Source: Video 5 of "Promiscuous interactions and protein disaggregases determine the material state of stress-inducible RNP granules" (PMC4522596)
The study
The authors ask what material state P bodies and stress granules have in living budding yeast and mammalian cells, using live imaging, biochemistry and 1,6-hexanediol, an aliphatic alcohol that interferes with weak hydrophobic interactions.

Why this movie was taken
It is the washout part of the hexanediol experiments on yeast P bodies. Budding yeast express Lsm4-GFP (green; Lsm4 is a P-body protein, hence the label "Lsm4 (PB)") from the endogenous gene. Cells were starved of glucose, treated with 5% 1,6-hexanediol for 1 hr, then hexanediol was washed out with fresh medium and the cells were filmed; whether that medium contained glucose is not stated. Single panel, no untreated control in view. Wide-field fluorescence; the methods describe deconvolved maximum projections of 8-14 images. 12 frames; the printed clock runs from 0.0 to 77.0 min, so about 7 min apart if evenly spaced. A scale bar is drawn; its length is not given for the movie (5 µm in the related figure).

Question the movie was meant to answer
How is Lsm4-GFP distributed in the cells after hexanediol is removed, and does this change over time?

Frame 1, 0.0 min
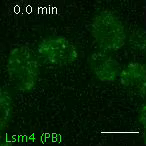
These budding yeast carry GFP on Lsm4, a subunit of the cytoplasmic Lsm1-7 ring, which binds the 3′ ends of deadenylated mRNAs and promotes their decapping; Lsm4 also belongs to the nuclear Lsm2-8 ring that binds U6 RNA. In other work, glucose starvation shuts down translation within minutes, and the mRNAs released from ribosomes gather with Lsm1-7, Pat1, Dhh1 and Dcp1/Dcp2 into P bodies. Many weak contacts hold these together, including ones made by disordered regions such as Lsm4's asparagine-rich tail. Hexanediol weakens such contacts, so its removal asks whether dispersed components can reassemble.

At the start of the washout series, most Lsm4 appears dispersed: a dim haze fills the cells, without the few bright, compact foci expected of starved yeast. The haze is uneven, probably because vacuoles exclude the protein. One cell is brighter and holds several small specks, and its neighbours have fainter ones. These could be P-body remnants, early reassembly or small hexanediol-induced clusters, though the faintest are hard to separate from noise. Dispersal by hexanediol is inferred, since no pre-treatment frame is shown. If the components remain competent, and mRNA is still available, Lsm4 should concentrate into brighter foci; restored glucose would work against that.

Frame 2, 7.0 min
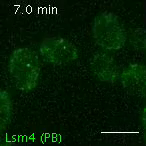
In one cell, Lsm4 may be starting to condense again: a single compact focus now stands out from the haze where only faint specks were visible 7 min earlier. If it persists, the simplest reading is that weak contacts among Lsm4, its decay-factor partners and mRNA can hold again once hexanediol leaves, letting a local cluster capture diffusing protein. A small remnant drifting into view is less likely in a projection through the cell, but one frame cannot exclude it or a noise spike.

The neighbour that was brightest has changed differently: its mean signal is about a fifth lower and most of its specks have faded, leaving one small sharp focus near where a speck already was. The weaker specks may have dissolved or fed that focus. Bleaching alone is an unlikely cause, because the first cell's haze did not dim, but a shift in focal depth could also hide specks. Lsm4 remains mostly dispersed in the other cells, so any recovery is early and uneven between cells.

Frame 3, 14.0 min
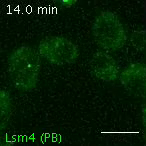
The focus in the first cell is now better supported as a real Lsm4 assembly: it has persisted for 7 min in almost the same place and carries nearly half as much signal again, which makes a noise spike unlikely. It probably keeps capturing Lsm4 complexes and mRNA faster than it loses them. It still holds only a few percent of the cell's Lsm4 signal, so nearly all of the protein remains dispersed. A second, fainter speck has appeared near one end of this cell and could be another nucleation site, if it lasts.

In the neighbour, the sharp focus seen at 7 min is gone, leaving only haze and weak specks. It sat where a speck was already present at 0 min, so it was probably a real cluster too small to be stable; either way, it does not support the earlier idea that specks were feeding a lasting focus. The other cells still hold mostly dispersed Lsm4.

A much brighter cell edge with an intense spot has entered at the border of the field. It was probably carried in, so its spot says nothing about when assembly occurred.

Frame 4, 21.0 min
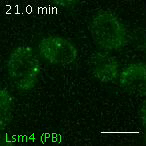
Lsm4 assembly seems to be spreading to more cells, while still taking up little of the protein. The first cell's main focus has grown by about half again and carries roughly twice its signal at 7 min. It now lies near the cell edge, about 1 µm from its earlier site if the bar is 5 µm. Most simply, one mobile assembly moved through the cytoplasm while gaining Lsm4, although dissolution and fresh nucleation cannot be excluded at 7-min sampling. The haze now leaves a clearer dark centre, probably the vacuole, which would confine assemblies to the surrounding cytoplasm.

The neighbour again holds a compact focus, where only a weak patch was visible before. Its haze forms one outline around an off-centre dark area, probably its own vacuole. The cell at the opposite border has brighter patches along one end, and the lower-border cell shows one clear speck. These fit renewed clustering, but need to persist. The first cell's second speck has gone and a different faint one has appeared at its other end, so it does not support a stable nucleation site; small clusters may be forming and dissolving. Most Lsm4 remains dispersed.

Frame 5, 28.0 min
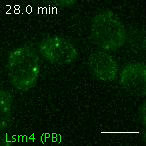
Lsm4 assemblies now hold in two cells and may be forming in a third. The first cell's main focus stays at the cell edge with little change in size or brightness, so its growth has slowed, perhaps because capture and loss of Lsm4 are nearly balanced. It barely moved, unlike in the previous interval; it may now be confined between vacuole and cell cortex.

The neighbour's focus has persisted almost in place, which supports renewed clustering there, and fainter specks have joined it. The cell at the lower border, which had one clear speck, now has about three, probably several nucleation sites competing for the same dispersed Lsm4, though some may have moved into view.

The patches in the cell at the opposite border have faded back to haze, so they were not the start of lasting assemblies. The first cell's small specks have also rearranged, as expected if small clusters are unstable. Most Lsm4 remains dispersed.

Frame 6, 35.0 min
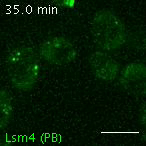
Lsm4 is now condensing at several sites in the first cell. At the end where there were only diffuse patches at 28 min, two compact foci and a fainter third have formed, while the main focus persists at the opposite edge, slightly elongated, with a smaller one about 1 µm away. Loose clusters there probably tightened by capturing nearby Lsm4 complexes and mRNA. The small companion could be a new nucleation site, a speck that moved in, or a fragment of the main assembly; 7-min sampling cannot tell. This cell's haze looks dimmer, as expected if the foci draw on the dispersed pool, though bleaching would also dim it.

Recovery remains uneven. The neighbour's focus has weakened into a broader patch, so its clustering looks less stable than I suggested at 28 min. The lower-border cell's specks now sit closer together, but have not merged into one focus. One faint, sharp speck in the upper cell of the opposite group needs to persist to count as assembly.

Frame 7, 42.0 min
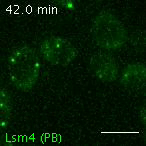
Lsm4 is now gathering into fewer, brighter assemblies in some cells, and clustering reaches more of them. In the lower-border cell, the close-set specks have given way to two bright foci about 2.5 µm apart (if the bar is 5 µm), plus a fainter one. Some specks probably grew, by fusion or by capturing Lsm4 complexes, while others dissolved, though foci could also have moved into view.

The first cell keeps both end foci and gains another at its edge, where there was only a faint patch. Its foci ring the dark centre, as expected if the vacuole confines them. The main focus is rounder but no brighter and its companion has faded, so fusion is possible but not shown.

The neighbour's patch is again a sharp focus at the same site, so I was too quick to call its clustering unstable. Two cells in the opposite group show new weak foci, but the upper cell's speck has vanished and does not count as assembly.

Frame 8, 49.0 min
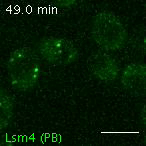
In the first cell, Lsm4 is being redistributed among foci rather than added to them, while the neighbour's focus still grows. The first cell's main focus changes little in signal, and a distinct companion now sits beside it where there was only a faint speck, so that small cluster probably captured more Lsm4 complexes and mRNA. Both lie about 0.6 µm further along the cell edge (if the bar is 5 µm) and remain separate. A third focus shifted similarly. One end focus is sharper and the other has faded, as if assemblies exchange material through the dispersed pool, though depth changes could mimic this. Together the foci hold about a seventh of this cell's signal, as at 42 min, so gains and losses roughly balance.

The neighbour's focus is larger and brighter at the same site, with new weaker specks.

The lower-border cell has lost its two bright foci, leaving haze and a spot at the image edge; they may have dissolved or moved out of view. In the opposite group, one weak focus has faded to haze and the opposite-border cell's has loosened into a patch, so clustering there is not yet stable.

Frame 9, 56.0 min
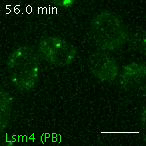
In the first cell, Lsm4 assemblies now look persistent rather than growing. The cell keeps its foci at almost the same sites around the dark centre, so capture and loss of Lsm4 are probably close to balance, with vacuole and cortex limiting their movement. The main focus and its companion are both dimmer but still separate after 7 min less than 1 µm apart, so they have not fused over that time; bleaching or a depth change could contribute to the dimming. The elongated focus near one end has become more compact, and loose clusters have appeared in the cytoplasm near it.

The neighbour's main focus holds its place and carries slightly more signal, while the speck beside it has gone, consistent with larger assemblies outlasting small ones. A fainter focus also persists at its far side, in what is probably a rim of the same cell's cytoplasm beyond its vacuole, since one continuous outline encloses both sides of the dark area.

Other cells mostly retain dispersed Lsm4, with only isolated faint specks. The intense spot at the upper border is cut off by the image edge, so it cannot be counted as new assembly.

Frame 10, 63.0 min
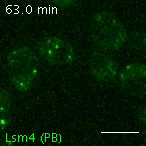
Lsm4 assemblies are being remodelled in both the first cell and its neighbour. In the first cell, the main focus stays at the cell edge, slightly dimmer, and its companion is gone. The end foci have faded or vanished, and one compact focus now lies in the cytoplasm at the opposite end. Loose clusters there may have tightened by capturing Lsm4 complexes and mRNA, or the nearby edge focus may have moved about 1 µm (if the bar is 5 µm). Fusion of the companion is possible, but the main focus did not brighten. The foci together hold about a tenth of this cell's signal, down from about a seventh, so some Lsm4 has probably returned to the dispersed pool.

The neighbour's main focus has dimmed while a second one has condensed where Lsm4 was only loosely clustered, as if both draw on a shared pool. The focus in its cytoplasm beyond the dark area persists.

The lower-border cell again has two foci, one very bright, near the sites seen at 42 min; reassembly or movement back into view would both fit. The cell at the opposite border gains two weak foci, and the upper cell of that group now shows two faint ones near its far edge. All need to persist. Elsewhere, Lsm4 remains mostly dispersed.

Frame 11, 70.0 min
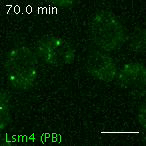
Lsm4 is again more concentrated in compact assemblies in the first cell and its neighbour. In the first cell, the foci hold about an eighth of the signal, up from about a tenth. The haze in both has also dimmed slowly through the movie, but so has the haze in the upper cell, which has no bright foci, so bleaching is a simpler cause than recruitment.

In the first cell, the main focus holds at the cell edge and the focus at the far end has brightened again. The compact focus seen in the cytoplasm at 63 min is gone and a brighter one lies at the opposite edge, about 1.5 µm away (if the bar is 5 µm) and within about 0.5 µm of the edge focus seen at 56 min. One mobile assembly may have left that site and returned, but dissolution and fresh nucleation remain possible.

In the neighbour, one focus has nearly doubled in signal while the other has loosened into a string of weak specks, as expected if material passes to the larger assembly. The focus beyond its dark area has faded but is still detectable.

The opposite-border cell's two weak foci persist, and so do the upper cell's two faint ones, supporting real clustering in both. The lower-border cell's very bright focus is gone, perhaps out of view.

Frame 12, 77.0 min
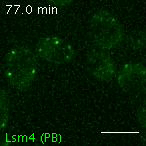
Lsm4 assemblies in the first cell now look fairly stable: all three foci persist around the dark centre and still hold about an eighth of the cell's signal. The one at the opposite edge has shifted about 0.6 µm along that edge (if the bar is 5 µm) while the other two stayed put, supporting a mobile assembly confined between vacuole and cortex. The far-end focus is sharper with little change in total signal.

In the neighbour, the string of specks has gone, yet the main focus is dimmer, which weakens my idea that they were feeding it; their Lsm4 may have returned to the dispersed pool. Its cytoplasm beyond the dark area now has two weak foci, one at the site occupied since 56 min, and another has appeared at the cell's opposite end, so several assemblies coexist in this cell too. One of the opposite-border cell's foci has loosened into a patch, as has one in the upper cell, while the other holds in each.

By 77 min, Lsm4 can regather after hexanediol, but unevenly and only in part: most of it is still dispersed, even in the cells with bright foci. Without an untreated control or known glucose status, incomplete recovery cannot be blamed on hexanediol damage alone.

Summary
In other work, glucose starvation releases mRNAs from translation, and these gather with Lsm1-7 and other decay factors into P bodies through many weak contacts. Hexanediol disrupts such contacts, and its removal tests whether the components can reassemble.

At 0 min, Lsm4 is mostly a cytoplasmic haze with small, weak specks. The first cell forms one focus at 7 min, which roughly doubles in signal by 21 min, when its neighbour also holds one. By 35-42 min the first cell has several foci around a dark centre, probably the vacuole, and they hold about a seventh of its signal, against about 2% at 7 min. That share then fluctuates between about a tenth and a seventh as foci fade, move or reappear, as at 56 and 63 min. By 77 min the first cell keeps three compact foci, and its neighbour has one main focus plus weaker ones, two of them probably in its cytoplasm beyond the vacuole. Fainter foci come and go in the border cells, and from 63 min in the upper cell. The haze dims by about a third, but it also dims in the upper cell, which has no bright foci, and in the untreated control of the companion hexanediol movie, so bleaching is enough to explain most of it.

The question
Lsm4 starts mostly dispersed after hexanediol removal and partly regathers into compact foci over the next 77 min. Clear foci in the whole field rise from one at most at 0 min to between five and nine from 35 min on. The change shows best in the first cell and its neighbour: compare 0 min with 21, 42 and 77 min. Recovery is slow, uneven between cells and partly reversible, and most Lsm4 stays dispersed.

The movie answers the descriptive question partly: redistribution is clear, but few cells are in view, and foci can leave the field. It cannot show that these foci are complete P bodies, since only Lsm4 is labelled. In the companion movie, different starved cells lose their Lsm4 foci within about 30 min of 5% hexanediol, while untreated cells keep theirs for 35 min. That supports dispersal before this movie began, but without the same cells before treatment, a matched control or known glucose status, neither the extent of recovery nor its cause can be judged.

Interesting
1. Cells recover differently: by 42 min the first cell, its neighbour and the lower-border cell hold bright foci, and a mostly hidden cell at the upper border shows a very bright one, already seen at 14 min, while the opposite group stays largely diffuse. They may differ in Lsm4, available mRNA, hexanediol injury or how completely their P bodies dissolved. The difference is fairly clear, its cause unknown. Test: track many cells before, during and after treatment with a viability dye, total Lsm4-GFP and an mRNA reporter.

2. The first cell keeps several separate foci around its dark centre instead of one; in the companion washout movie of Rnq1PD, many small specks give way to fewer, larger foci. The vacuole and cortex may keep the Lsm4 foci apart, or the assemblies may fuse poorly. I am fairly sure of the pattern, but not of the mechanism. Test: mark the vacuole, image every few seconds in 3D, and compare mutants with altered vacuole size.

3. No cell clearly grows or buds during 77 min, although glucose-fed yeast often divide in about 90 min. Cells may still be starved or recovering from hexanediol. Confidence is low, because outlines are faint. Test: add brightfield, wash out with and without glucose, and measure growth alongside foci.

